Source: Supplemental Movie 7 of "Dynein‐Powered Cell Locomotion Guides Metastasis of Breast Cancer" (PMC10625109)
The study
The authors film human breast cancer cells on micropatterned collagen and in 3D gels, and test what myosin and microtubule motors contribute to adhesion, protrusion and migration.

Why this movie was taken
It is a genetic test of the link between dynein and its cofactor dynactin. MDA-MB-231 cells expressing the CC1 domain of p150(Glued), a dynein-binding part of dynactin that competes for dynein, fused to GFP (green), are mixed about 1:1 with control cells without the construct. Non-green cells are wild type or have little GFP. Brightfield (grey) and GFP are overlaid in one panel. The substrate is a stiff gel (G′ = 55 kPa) printed with a rhomboid collagen-1 grid (1 µm lanes, 15 µm pitch, crossing at 22°). The legend says cells were on the grid for 48 h before filming; the methods describe overnight attachment, then 25 µM blebbistatin (myosin II inhibitor). A figure legend instead links Movie 7 to freshly seeded cells, so preincubation and drug timing are unsure. Clock 00:00 to 07:00 (h:min), 43 frames, about 10 min apart; scale bar 100 µm.

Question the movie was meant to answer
Do CC1-GFP cells and their non-green neighbours differ in shape, adhesion and protrusion on the grid over time?

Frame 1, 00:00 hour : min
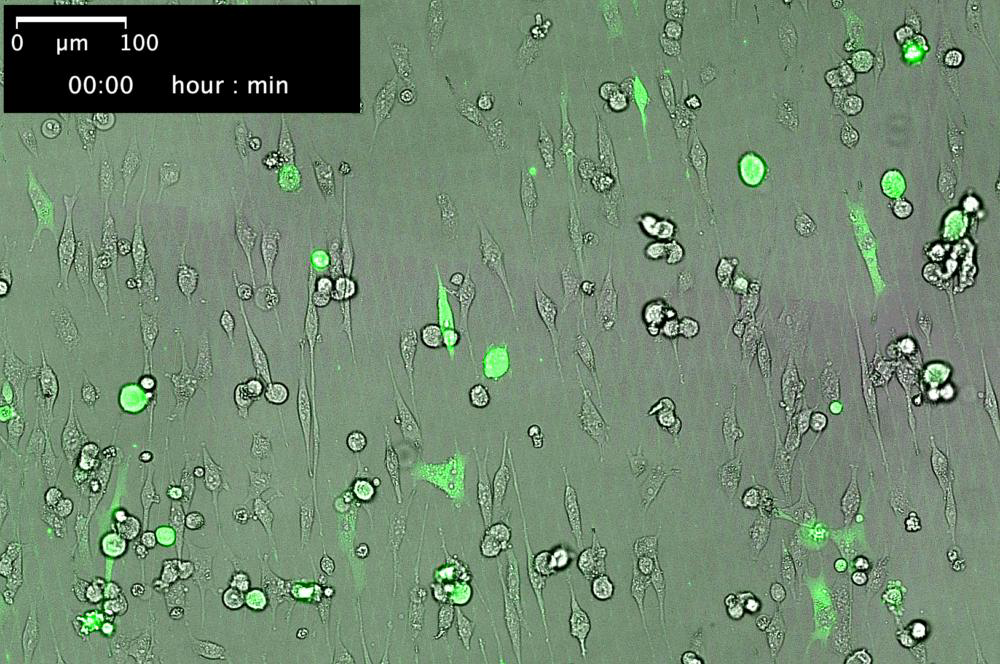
These MDA-MB-231 breast cancer cells hold on to narrow collagen lanes through integrins, and because the lanes cross at a shallow angle, adhesion and protrusion are steered along one axis. Actin polymerization pushes protrusions out and myosin II normally pulls against the adhesions. Microtubules run into the protrusions, and dynein, a minus-end-directed motor, carries cargo and can pull on microtubules when anchored at the cortex or to actin. Dynactin helps dynein bind cargo and move processively. CC1-GFP should occupy dynein and keep it from intact dynactin, so the test is whether cells still spread and extend along collagen, particularly if blebbistatin has weakened myosin II.

Most non-green cells are already attached and polarized, with spindle bodies and thin processes drawn out along the lanes, so contact guidance is established. CC1-GFP cells are mixed: several bright ones are round or oval without visible processes, while others are elongated spindles and one is spread into a broad triangle. Expression therefore does not abolish adhesion outright, perhaps because CC1 dose varies. Many non-green cells are round too, singly or in clumps, and may be poorly attached, dividing or dying, so roundness alone cannot be assigned to CC1. Bright GFP cells are clearly fewer than half, and some non-green cells may carry low CC1. One frame cannot show who is extending or retracting.

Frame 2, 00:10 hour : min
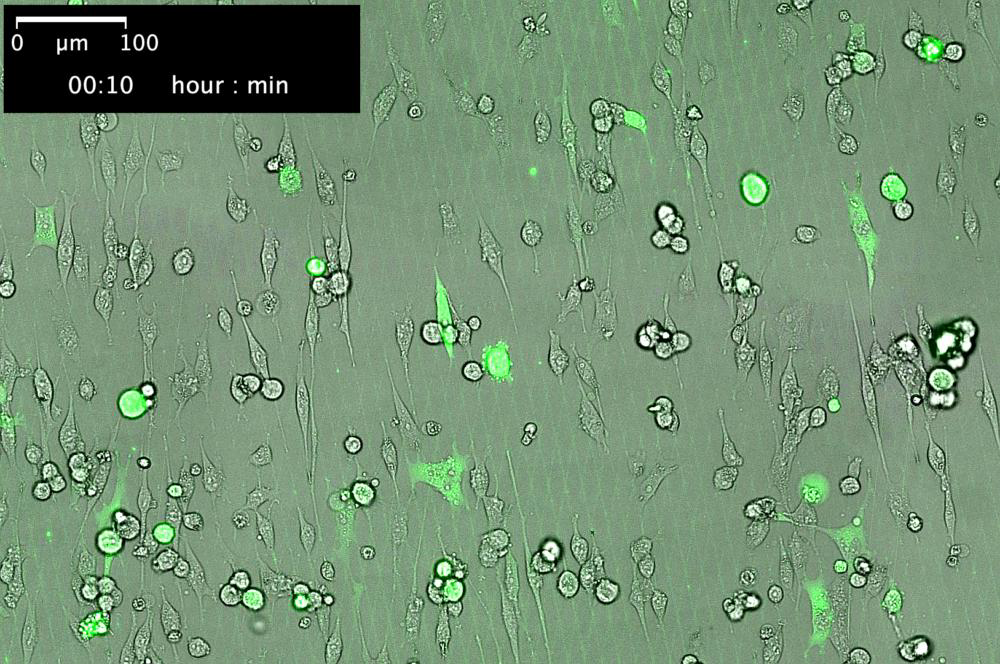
Adhesion strength now separates the cells. Attached cells remodel on their lanes, while a refractile clump near one edge, including a CC1-GFP cell, has apparently shifted roughly 90 µm as a unit. That is too far for crawling in 10 min, so it was probably loose and carried by fluid.

CC1-GFP does not freeze shape. One long positive cell has narrowed its blunt end into a thin process tapering along the lane, by extending, by leaving a tail as the body moves, or both. A bright spindle has instead pulled in one end and shortened to a compact body with a thin tail, so some retraction still works. Another bright oval cell has gained a ragged rim of small protrusions or blebs but no lane-guided process, while two other bright rounded cells barely change.

Non-green spindles mostly keep their long processes, though some shorten or round too. The CC1 cells therefore still differ among themselves, and 10 min cannot separate expression dose from cell health or residual myosin activity.

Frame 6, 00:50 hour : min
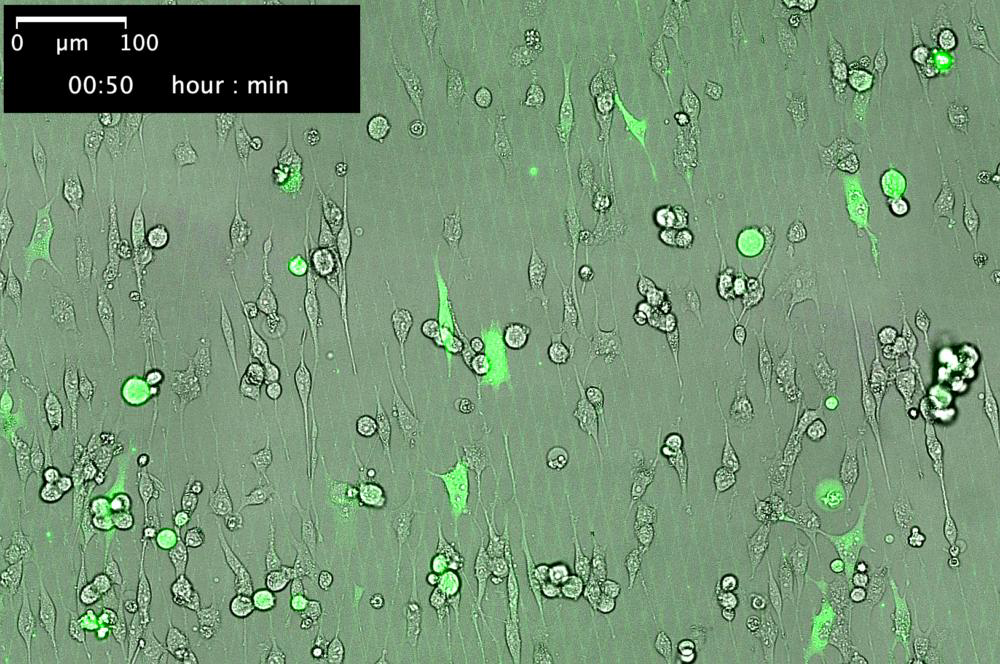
Dynein interference still leaves many CC1-GFP cells able to spread, polarize and retract. The bright oval cell with the ragged rim flattened within 10 min into a broad slab along the lanes, then mostly held that form with finger-like ends. So its small protrusions came just before spreading, but none has yet become a long, thin process. The compact spindle that had pulled in has drawn out again, and the broad triangle has gathered into a narrower body with slender corners.

The long positive cell kept its thin process until about 00:30, then lost much of its length by 00:40, leaving a thickened, kinked tip. Retraction could use residual myosin II, membrane tension or adhesion loss.

Other bright cells stay round. One slid about 50 µm along the lane direction without polarizing, suggesting weak anchorage. Non-green cells also extend, including from beneath rounded clumps. Shape change is thus shared by both groups, while poor spreading marks only some CC1 cells, perhaps through dose or health.

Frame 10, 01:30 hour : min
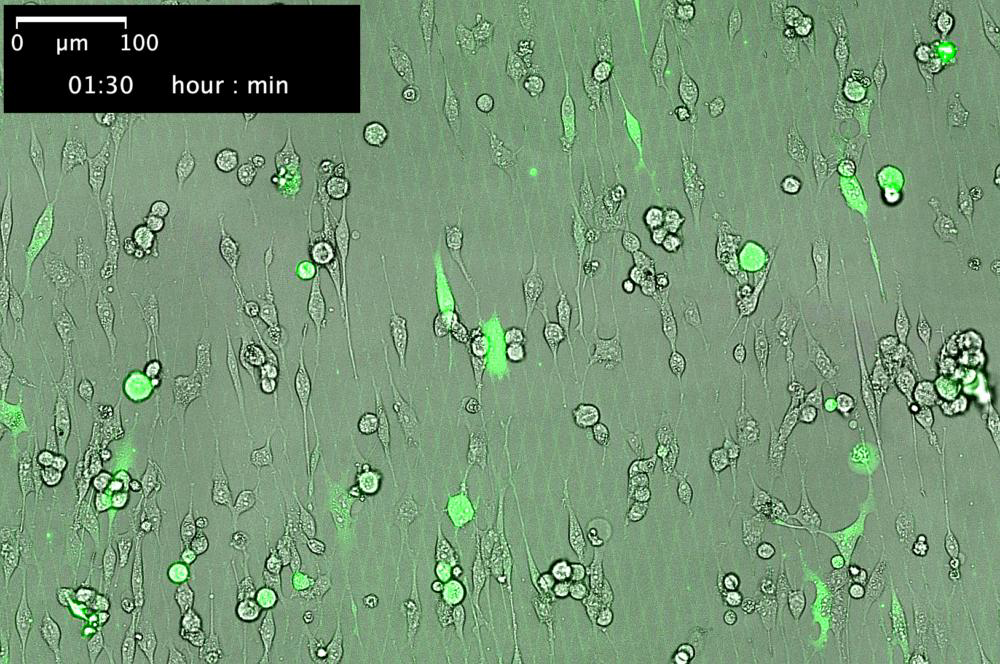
CC1-GFP cells can still rebuild a lane-guided process after losing one. The long positive cell whose tip had kinked slims its body and redraws a thin, straight tail. The thickening along this tail smooths out and its tip gains roughly 20 µm, mostly after 01:10. Since the tip advances, this is real extension; actin polymerization probably drives it, though microtubules could contribute and residual dynein activity remains possible.

Other CC1 cells take different routes. A triangular one becomes a spindle, whereas another pulls in its slender corners and becomes compact. The flattened slab narrows slightly without growing a long process. A small round cell becomes angular and appears to start spreading, so roundness can be temporary, while larger round cells persist. The cell with a diffuse GFP halo around an off-centre granular mass is probably blebbing or dying, and its sudden jump of about 45 µm after 01:20 suggests weak anchorage.

Controls overlap with this range: a fan-shaped non-green cell narrows to a spindle, while another rounds up. No clean split between the groups has appeared.

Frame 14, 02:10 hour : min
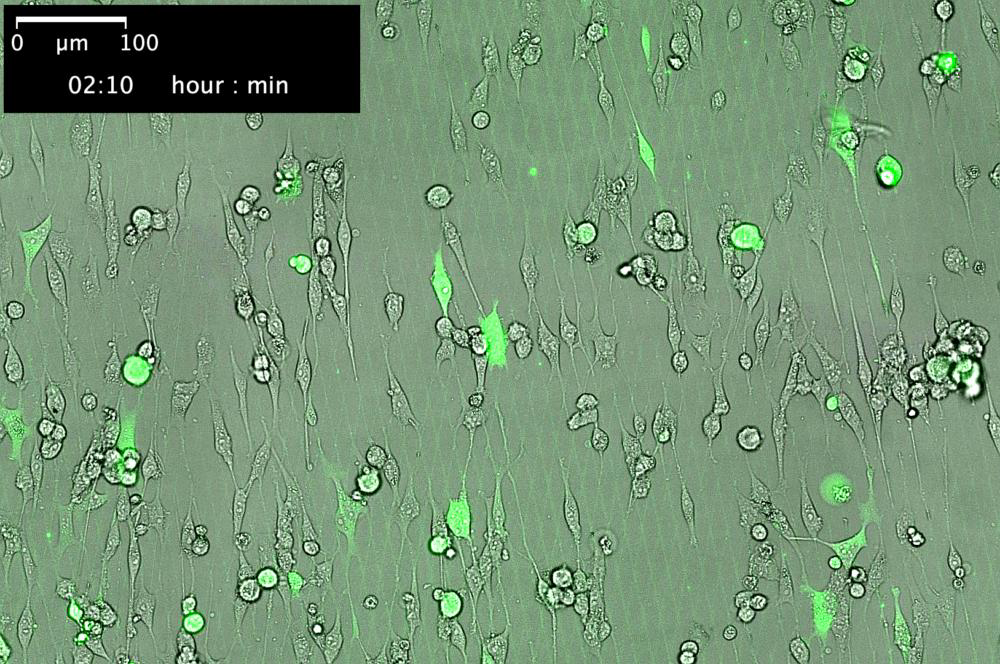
CC1-GFP cells can also lengthen a process by moving the body away from an anchored tip. In the long positive cell, the tail tip gains about 10 µm, mostly before 01:40, then holds. The body meanwhile shifts roughly 30 µm the other way, carrying a rounded non-green neighbour, and opens a broad, thin front. Most of the new tail is therefore trailing extension. Front protrusion probably pulls the body along while rear adhesions persist; slow rear release could reflect weak myosin II, dynein interference or both.

Adhesion fails differently in another CC1 spindle. It apparently loses one end by 01:40, recoils along its lane and is round by 02:00. Detachment, mitotic entry or damage could explain this, and a spread non-green cell also rounds in place.

Another CC1 spindle broadens into a triangle, while a large round CC1 cell grows only a side lobe. Non-green cells also lengthen tails, so tail elongation is not unique to CC1.

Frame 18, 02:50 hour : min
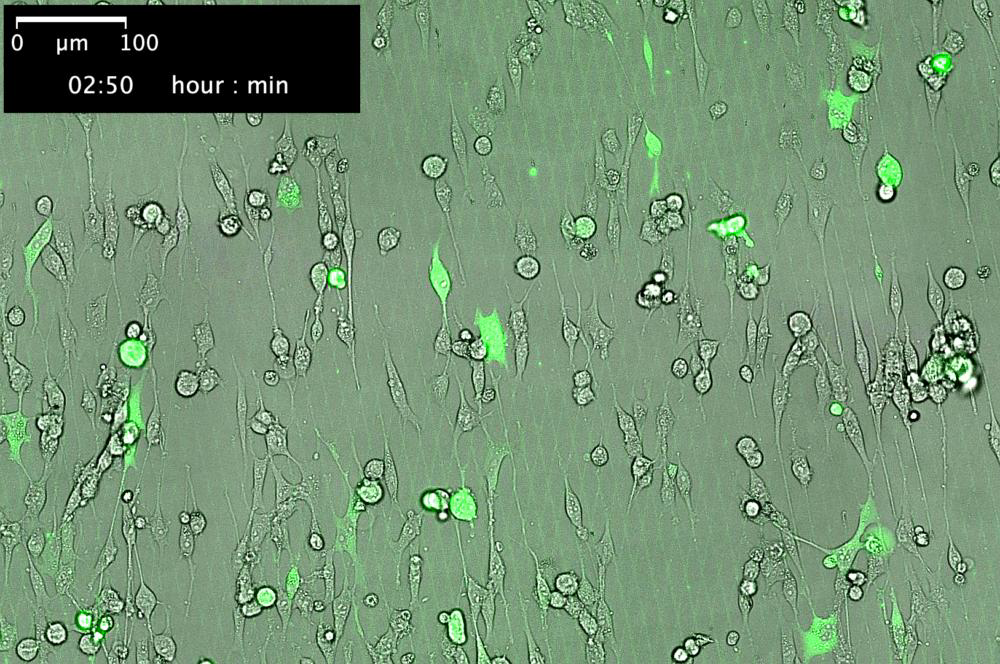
Rear adhesion outlasts the tail in the long CC1-GFP cell. By 02:20 its body is blocky with no visible link to the tail, and it then sits about 20 µm farther from the old tip. A GFP-positive strand stays on the lane and shrinks to a bead by 02:50. The overstretched tail probably tore, leaving adherent cytoplasm behind, although a link too thin to see is possible. Rear release thus seems to have failed, perhaps through weak myosin II or dynein interference.

Other CC1 cells still polarize: the broad triangle becomes a spindle, and a small one rounded at 02:30 draws out within 10 min. The large cell with a side lobe instead becomes grossly lobed and may shed pieces, suggesting damage or death.

One round non-green cell is replaced by two smaller touching cells at 02:30, probably a division. Cytokinesis usually needs myosin II, so inhibition may be incomplete; GFP excitation light can also inactivate blebbistatin. Some control rounding is therefore probably mitotic.

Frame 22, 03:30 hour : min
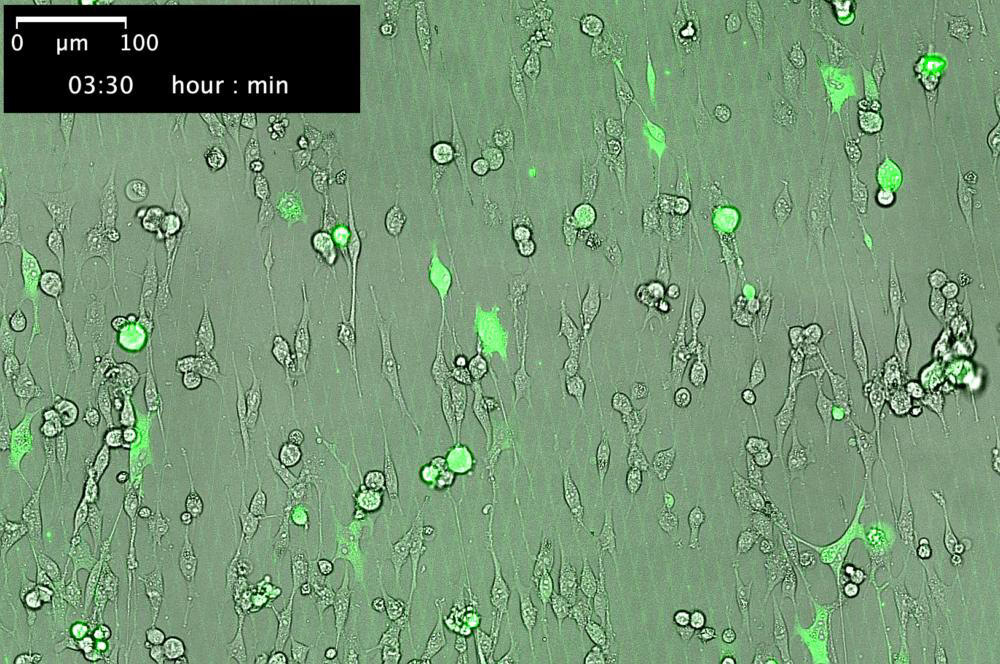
Rounding now looks like several different states. Two round, non-green cells each cleave into two touching cells, at 03:00 and 03:10, only 20-40 min after rounding, as in ordinary mitosis. The CC1-GFP cell that began as a broad triangle also rounds, becoming a sphere by 03:10, while the CC1 spindle that rounded by 02:00 remains an undivided sphere. Dynein-dynactin is implicated in clearing checkpoint proteins from kinetochores before anaphase (PMC3030593), so such roundness could reflect mitotic delay as well as poor adhesion; no DNA marker can settle this.

The grossly lobed CC1 cell gathers unevenly and is a smooth sphere by 03:30, with a small GFP-positive body tethered nearby on a thin thread. This weakens my earlier reading of damage or death. Such lobing usually needs cortical contraction, hinting at residual myosin II. Two other rounded or oblong CC1 cells break into granular clusters, one after 03:00 and the other by 03:30, and are probably dying.

Adherent CC1 cells still remodel: a small spindle draws about 60 µm along its lane while rounding, probably as one end lets go, whereas the cell that lost its tail, now many-cornered, narrows after 03:20. The broad slab stays spread.

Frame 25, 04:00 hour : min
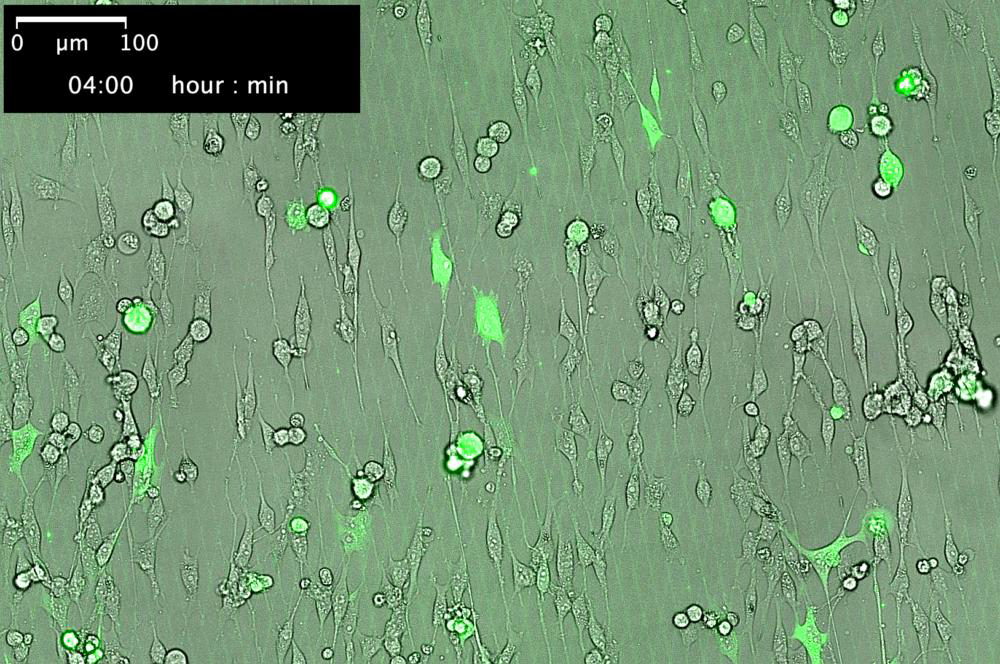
The CC1-GFP cell that abandoned its tail now rounds from a well-spread state. This many-cornered cell near the upper right pulls in its corners to a plump spindle by 03:40, is oval at 03:50 and nearly spherical at 04:00, its body shifting about 30 µm along the lane, back toward the old tail. As in the former triangle, rounding is therefore not just failure to attach. It could be mitotic entry, when focal adhesions disassemble and pressure rises against the cortex, or simple adhesion loss. Division, prolonged rounding or respreading would help separate these.

The reverse may be starting in the CC1 cell that was grossly lobed: its sphere gains a rough rim and becomes oval, still threaded to the small body it left behind. A similar rim preceded spreading earlier, but blebbing is possible.

Other CC1 cells stay adherent: the slab narrows slightly, one three-armed cell loses its long lane-guided arm while keeping others, and two spindles on converging paths meet end to end about 03:50. A non-green spindle travels roughly 35 µm along its lane and contacts the torn-off GFP-positive tail remnant, which has compacted and crept about 40 µm since 02:30. Guided migration thus continues in controls.

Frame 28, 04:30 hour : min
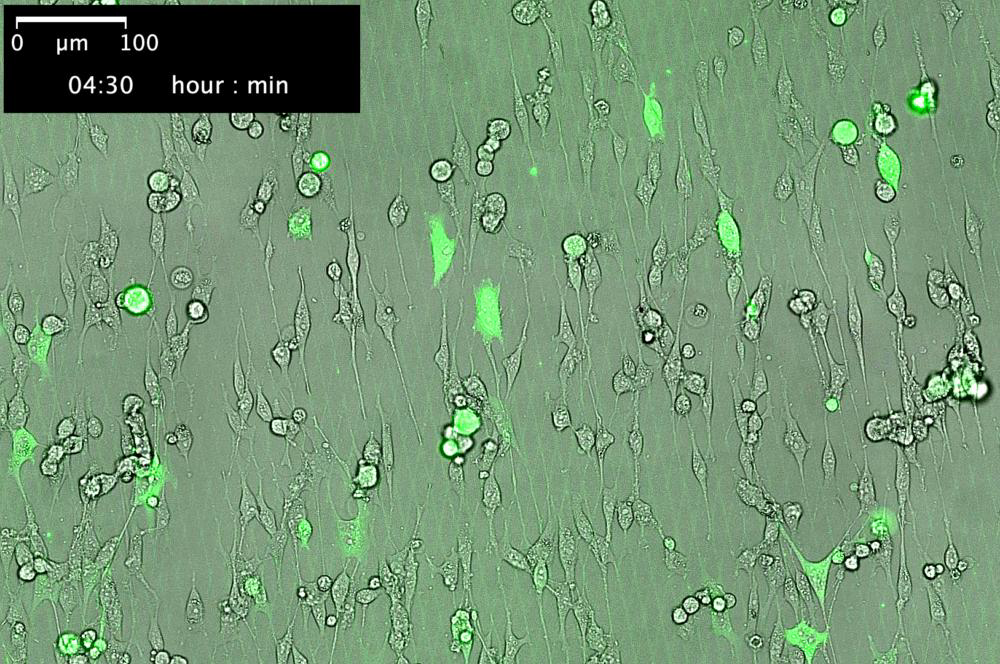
CC1-GFP cells can reverse rounding and realign with collagen, so rounding does not by itself mean permanent adhesion failure. The oval cell with the rough rim, which had been round, then grossly lobed, then spherical again, loses its ragged outline by 04:20 and becomes a pointed spindle about 45 µm long. Another positive cell also draws out from oval to spindle, and a small compact one, still round at 04:10, has tapered ends by 04:30. Renewed integrin attachment and actin-driven protrusion probably rebuild the axis. The rough rim thus again precedes spreading, favouring early protrusion over terminal blebbing. The whole sequence would also fit leaving a long, disturbed mitosis.

The formerly many-cornered cell has stayed smooth and spherical since 04:00 without dividing, compatible with mitosis or lasting adhesion loss. The large sphere is unchanged too, while another round CC1 cell shifts about 35 µm with its rounded non-green neighbour, suggesting weak anchorage.

Polarity keeps changing among spread CC1 cells: one broadens one end while tapering the other, and of the two spindles that met, the slimmer one slides alongside its broader neighbour until they look like one thick cell. Non-green spindles mostly keep their long processes.

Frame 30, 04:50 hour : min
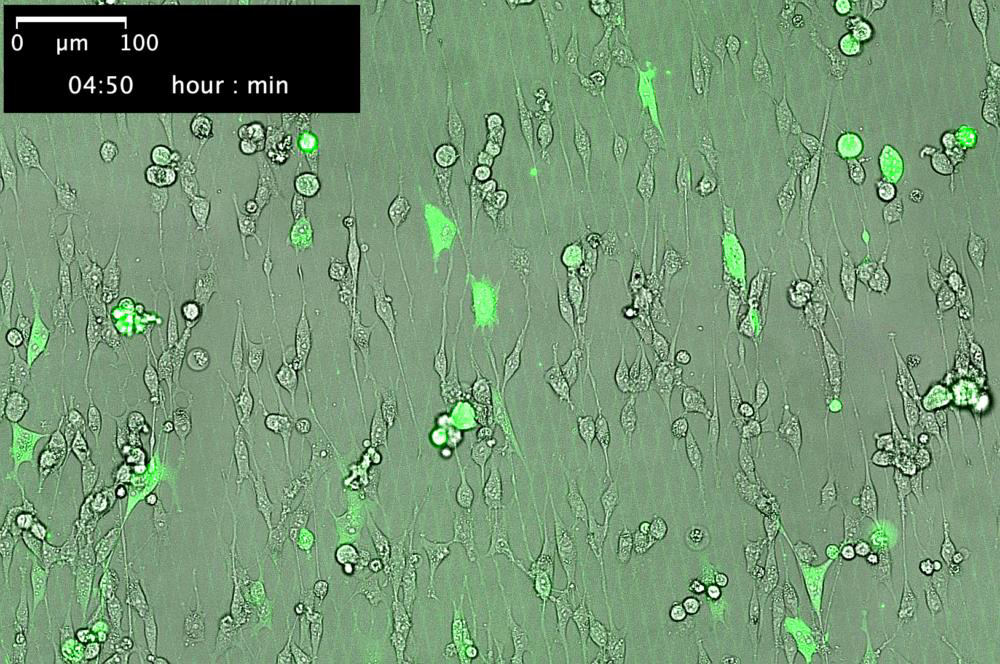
Dynein interference leaves adherent CC1-GFP cells able to move and repolarize, while a rounded one loses its integrity. The large CC1 sphere is still essentially round at 04:40, then becomes a bright lobed cluster with a beaded arm by 04:50. Apoptotic fragmentation is likely, perhaps after mitotic arrest, but an earlier CC1 cell recovered from gross lobing, so the next frames must decide. Violent blebbing would suggest some residual actomyosin contraction.

The formerly many-cornered cell remains spherical about 50 min after rounding, without dividing. That is still compatible with mitosis, delayed mitosis or weak adhesion.

The respread CC1 cell stays a spindle about 45 µm long and advances roughly 20 µm along its lane toward the small body it had left behind, so guided migration is possible even after lobing. The two overlapping CC1 spindles slide past each other: the slim one emerges beyond its broader neighbour, which moves the opposite way, so each keeps its own direction through the contact. Conversely, another pointed CC1 cell plumps into an oval, the slab shortens, and a star-shaped cell retracts its corners after 04:40. Spreading therefore remains reversible; non-green spindles largely keep their axes.

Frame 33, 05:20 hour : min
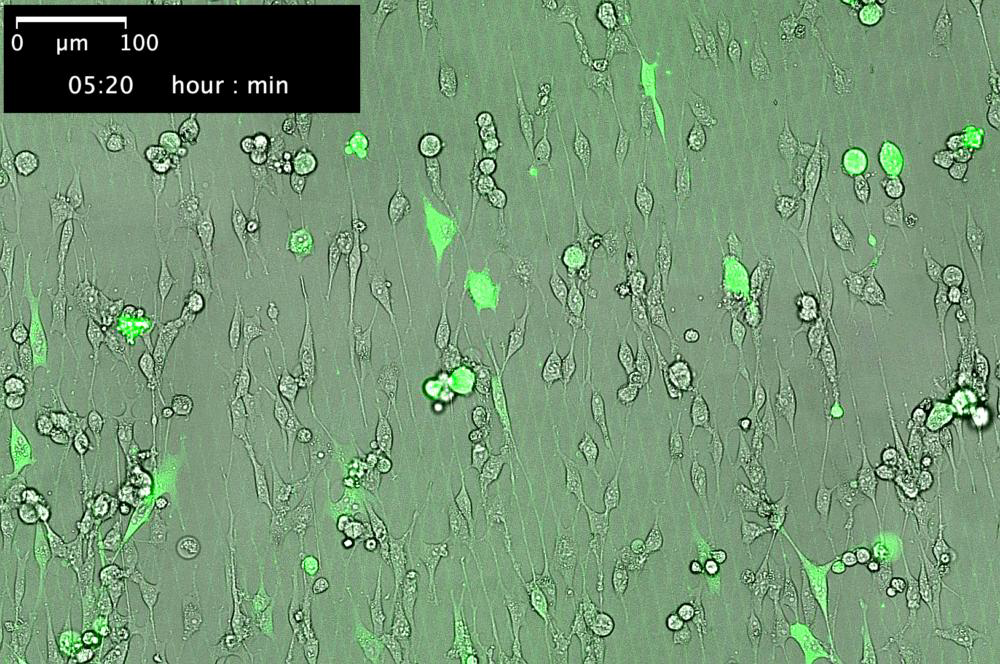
The large CC1-GFP cell that fragmented at 04:50 does not regather: its beaded arm shortens, but it remains a bright granular cluster through 05:20. Apoptosis is now more likely than reversible blebbing. A small, smooth, round CC1 cell also grows blebs by 05:00 and is a lobed cluster by 05:20, displaced about 45 µm, so it is probably loosely attached as well as damaged.

The formerly many-cornered CC1 cell is still a single sphere about 80 min after rounding, and drifts slowly along the lanes with a non-green neighbour beneath it. Delayed mitosis or lasting adhesion loss gains support, though without a DNA marker neither is shown.

Attached CC1 cells do not share one response. The slab shortens and broadens. The respread cell draws in its rear as its body moves toward neighbours; its thread to the small body it left behind thickens by 05:00, and the two abut by 05:20, so the pieces were probably never fully separated. Others align better: a star-shaped cell narrows along its lane, and the slim spindle that has passed its neighbour stays drawn out along its own lane. A non-green spindle meanwhile rounds up between 05:00 and 05:20, so rounding still occurs in both groups.

